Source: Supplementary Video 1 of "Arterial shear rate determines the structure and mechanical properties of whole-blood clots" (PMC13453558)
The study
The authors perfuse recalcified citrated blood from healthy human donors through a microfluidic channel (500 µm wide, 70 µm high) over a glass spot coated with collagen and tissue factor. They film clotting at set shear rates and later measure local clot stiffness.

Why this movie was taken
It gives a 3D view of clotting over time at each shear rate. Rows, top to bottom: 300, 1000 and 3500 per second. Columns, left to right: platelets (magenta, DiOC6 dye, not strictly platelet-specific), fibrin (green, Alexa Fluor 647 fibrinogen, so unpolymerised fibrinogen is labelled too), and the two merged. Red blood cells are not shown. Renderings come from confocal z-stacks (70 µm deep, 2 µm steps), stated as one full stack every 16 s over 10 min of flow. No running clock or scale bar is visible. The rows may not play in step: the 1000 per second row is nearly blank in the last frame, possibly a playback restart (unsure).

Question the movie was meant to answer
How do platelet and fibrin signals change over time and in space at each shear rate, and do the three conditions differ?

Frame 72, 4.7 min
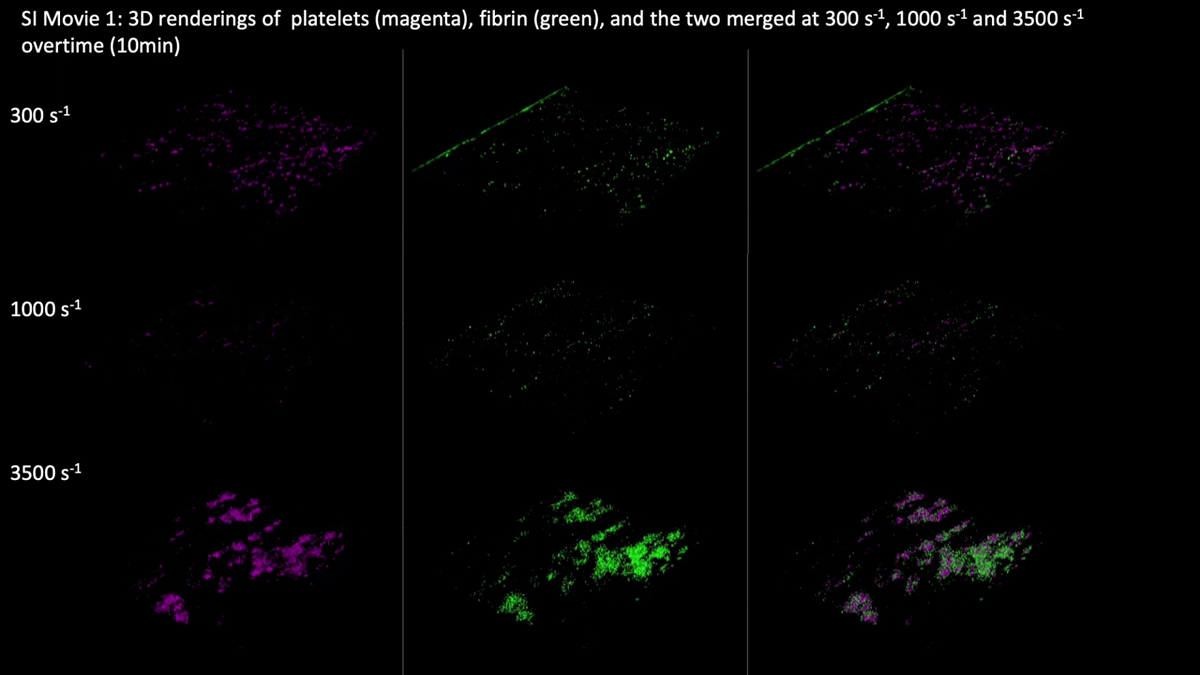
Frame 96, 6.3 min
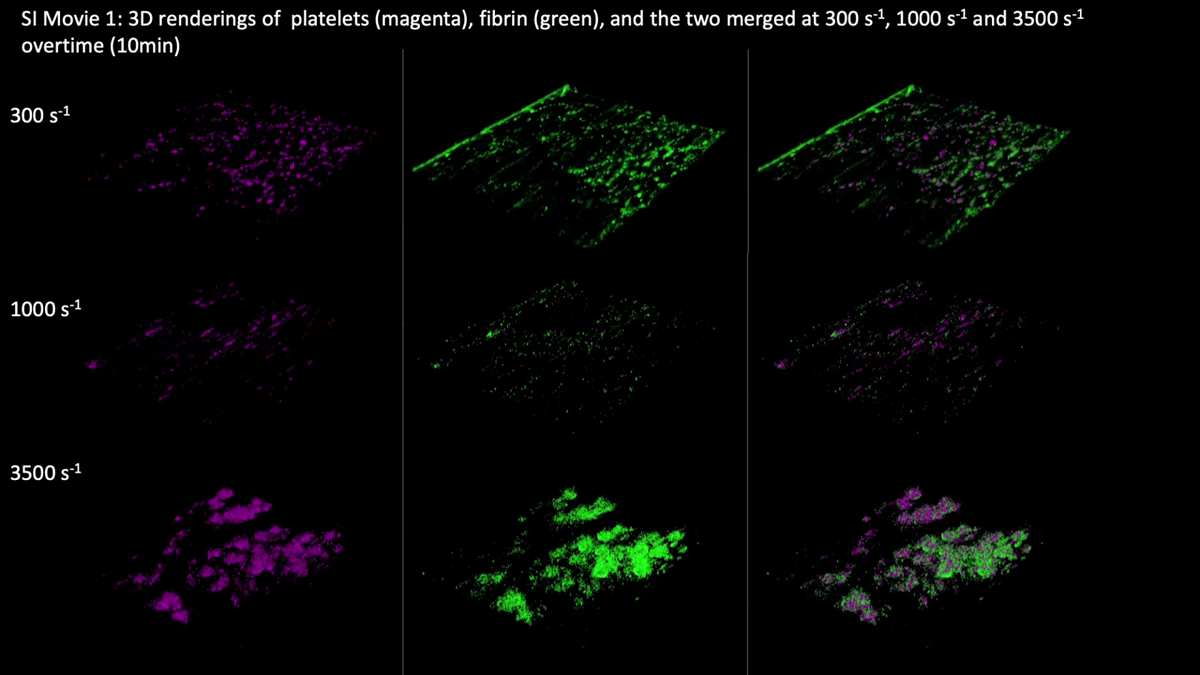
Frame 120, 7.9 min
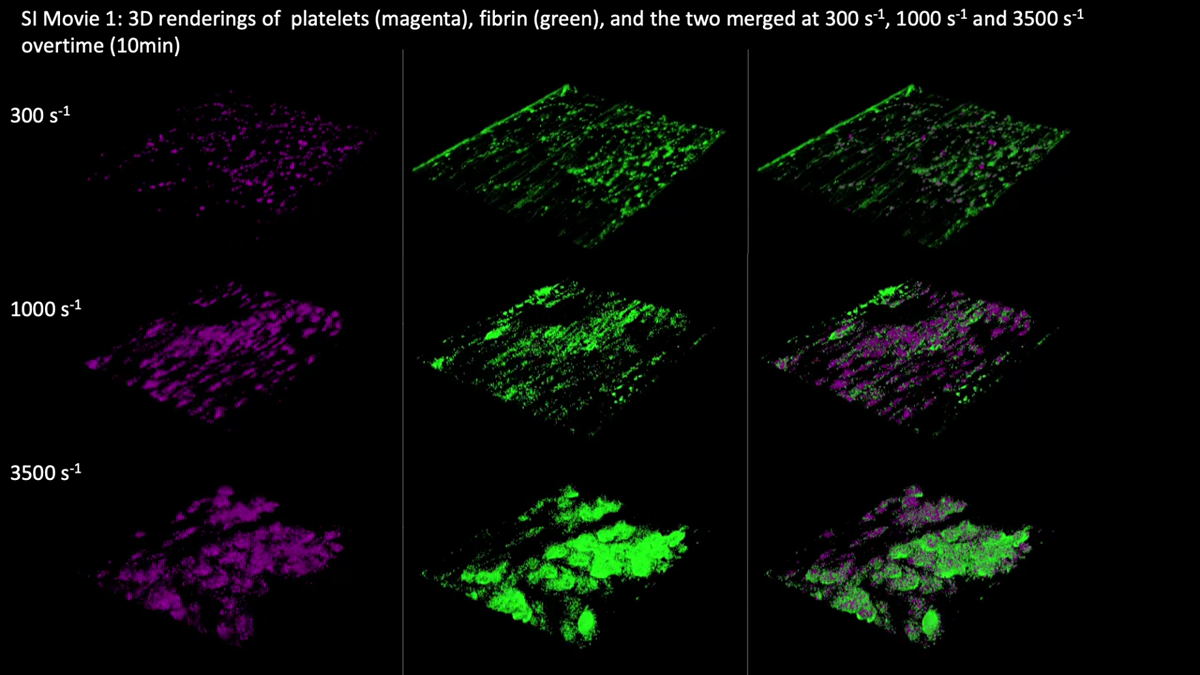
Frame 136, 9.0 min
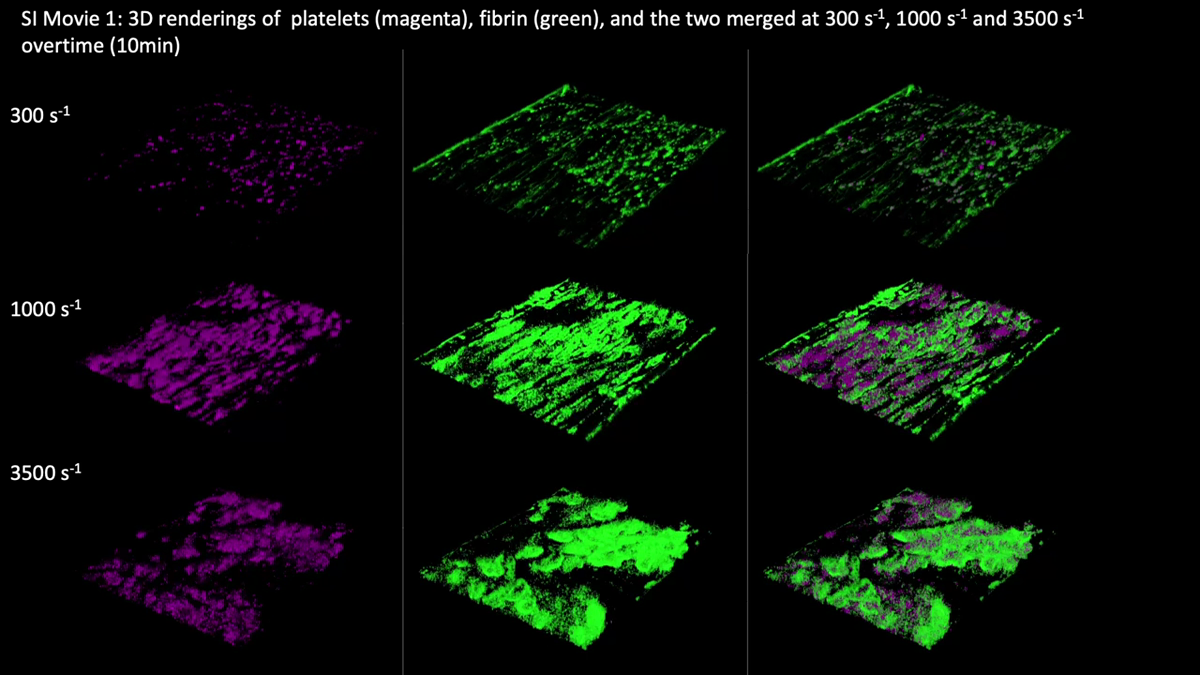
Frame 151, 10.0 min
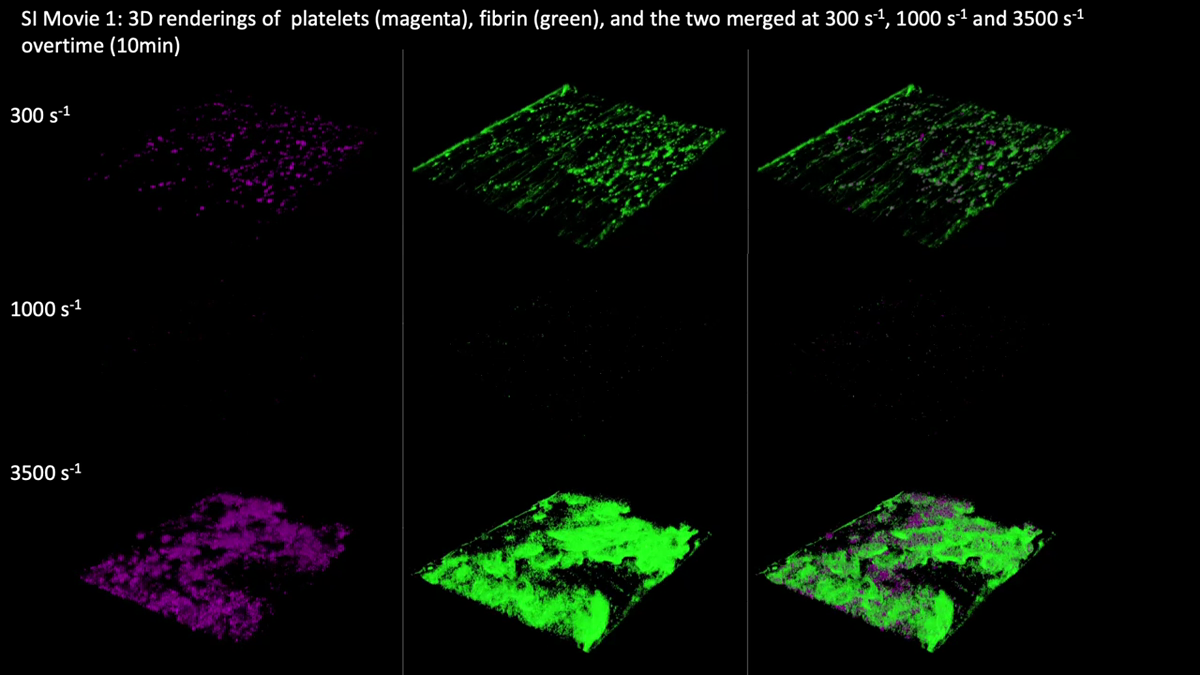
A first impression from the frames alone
Margin fibrinogen lines appear in shear order, although the clots on the spot do not. Seen: platelet-poor margin lines appear by about 4.7 min at 300 per second, become continuous by about 8.5 to 9.0 min at 1000, and appear by about 9.5 min at 3500. Platelet onset is not ordered this way: 3500 is early and 1000 is last. Known: washout of thrombin and monomer increases with flow, and corner flow is slow. Inference: the margin line may act as an internal readout of dilution-limited fibrin formation, separate from the platelet-driven process on the spot. At 3500 it appears only after the clot has become bulky, so partial obstruction may also have slowed the near-wall flow. With one clot per condition, the order could be chance.

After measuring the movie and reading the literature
Fibrin lines at channel walls: shear order unproven
In one clot per flow rate, fibrin lines along the channel side walls appear in order of flow rate, but in a second pair of clots the gap between 1000 and 3500 per second almost vanishes, so five clots cannot show that flow sets the order.

What could not be tested comes first: there is no thrombin inhibitor control, no near-wall flow measurement, no time of first blood contact, and only five independent clots, one at 300/s and two each at 1000 and 3500/s.

When blood clots over the coated spot, fibrin also lines the two side walls. The first reader saw these lines appear in shear order and proposed that they read out dilution of thrombin and monomer, separately from the platelet clot.

The order is real in Movie 1, in 3 clots and at both walls. Coverage passes half at volumes 10 and 11 (300/s), 15 and 17 (1000/s), 17 and 19 (3500/s), about 32 s per volume. In Movie 4, the same 300/s clot, the line sits at the wall in brightfield. It fills in one volume at 300/s, so it is not static glow. Platelets are scarce at 5 of 6 edges.

The spot indeed behaves differently in platelets: 3500/s first, 1000/s last. For fibrin the answer depends on the measure. With walls excluded, interior green reaches half at volumes 13, 17 and 14-15 for 300, 1000 and 3500/s, not in shear order, which favours the reader; its steepest rise, at 13, 17-18 and 17-19, is nearly in shear order.

The order does not clearly repeat. In the one extra pair, 1000/s walls pass half at volumes 10 and 12, the 3500/s top wall at 12, and the bottom wall never does. Clots at one rate differ by 3-7 volumes, more than the gap of about 2 between 1000 and 3500 in Movie 1. The paper's whole-field fibrin time does not differ between rates in 4 donors, though walls were not scored.

My best reading, at about 50%, is that fibrin becomes visible at the slow walls near each clot's own onset, and that this onset varies between clots. Cause is inferred. A true shear order (20%), blood ageing in the tubing (15%; transit nearly twelve times longer at 300/s by my arithmetic from the formula), late obstruction (10%) and label artefact (5%) remain.

One modest lead survives. At 300 and 1000/s at least one wall leads the interior in 3 of 3 clots, both walls in 2 of 3; at 3500/s this fails in one clot and holds for one wall in the other. The paper says fibrin originates at aggregates (Figure 6), and shows wall ridges in Figure 1A without comment in the caption. Scoring wall onset in the authors' 48 clots would settle it.

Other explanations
1. Dilution-limited fibrin in the corners, a true shear order separate from the spot (about 20%). For: both walls ordered in Movie 1; wall lags interior at 3500/s there. Against: near tie in the only extra pair; in Movie 6 the top wall (volume 12) does not lag its interior (half of maximum at 13).

2. Blood age or tubing dead time (about 15%). From the paper's formula I calculate about 15 µL/min total at 300/s and 170 at 3500/s (my arithmetic). The same dead volume then holds recalcified blood nearly 12 times longer at 300/s, favouring early fibrin. Dead volume and first-contact time are not given. Untested.

3. Late obstruction alters wall flow at 3500/s (about 10%). For: the line comes after the clot is bulky. Against: the syringe pump fixes total flow, although the two parallel arms could let flow divert to the other arm, which would slow it here; Movie 6 bottom wall stays at or below 0.47 despite a bulky clot. Untested.

4. Label stuck to the wall, wall glow or render threshold (about 5%). Static glow is excluded at 300/s (0.04 to 0.88 in one volume). Thrombin-independent adsorption is unlikely but has no control. Threshold can move onset by a volume or more.

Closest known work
Nearest paper opened: PMC13453558 (the source). Same: the clots, fibrin timing against shear. Different: whole field only; walls not separated. It describes Neeves et al. (its ref 28, not opened): less fibrin from 10 to 100/s in a purified system; same washout idea, lower rates, no cells or tissue factor. What is left as new is only wall onset against spot onset.

Seen as search openings only, not opened: PMC2823678 (2D model, flow sets clotting onset in a threshold-like way); PMC6064720 (contact-pathway fibrin at about 300 s without tissue factor at low CTI; a blood-clock rival); PMC9560616 (fibrin-led clotting model for low-shear devices); PMC13597280 (a same-journal item citing the source). Six searches gave no paper on side-wall fibrin onset against shear; this is weak evidence of absence.

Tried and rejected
My first draft said the interior fibrin surge follows the wall order. The wall-excluded test supports this only by steepest rise, not by half rise, so the claim was narrowed and the verdict moved from not supported to cannot tell. Rows out of step: same update frames, and the 300/s row matches Movie 4 within a volume; start offsets of the other rows are unknown. Movie 4 as a replicate: rejected, same clot. Static wall glow: rejected at 300/s. Row counts in a check overlapped and were replaced by; platelet edge values in a check used a wrong offset and were replaced by a check. A check failed for memory, rerun as a check. Movie 6 interior drops from 0.752 to 0.536 at volume 18, unresolved, after the onsets used.

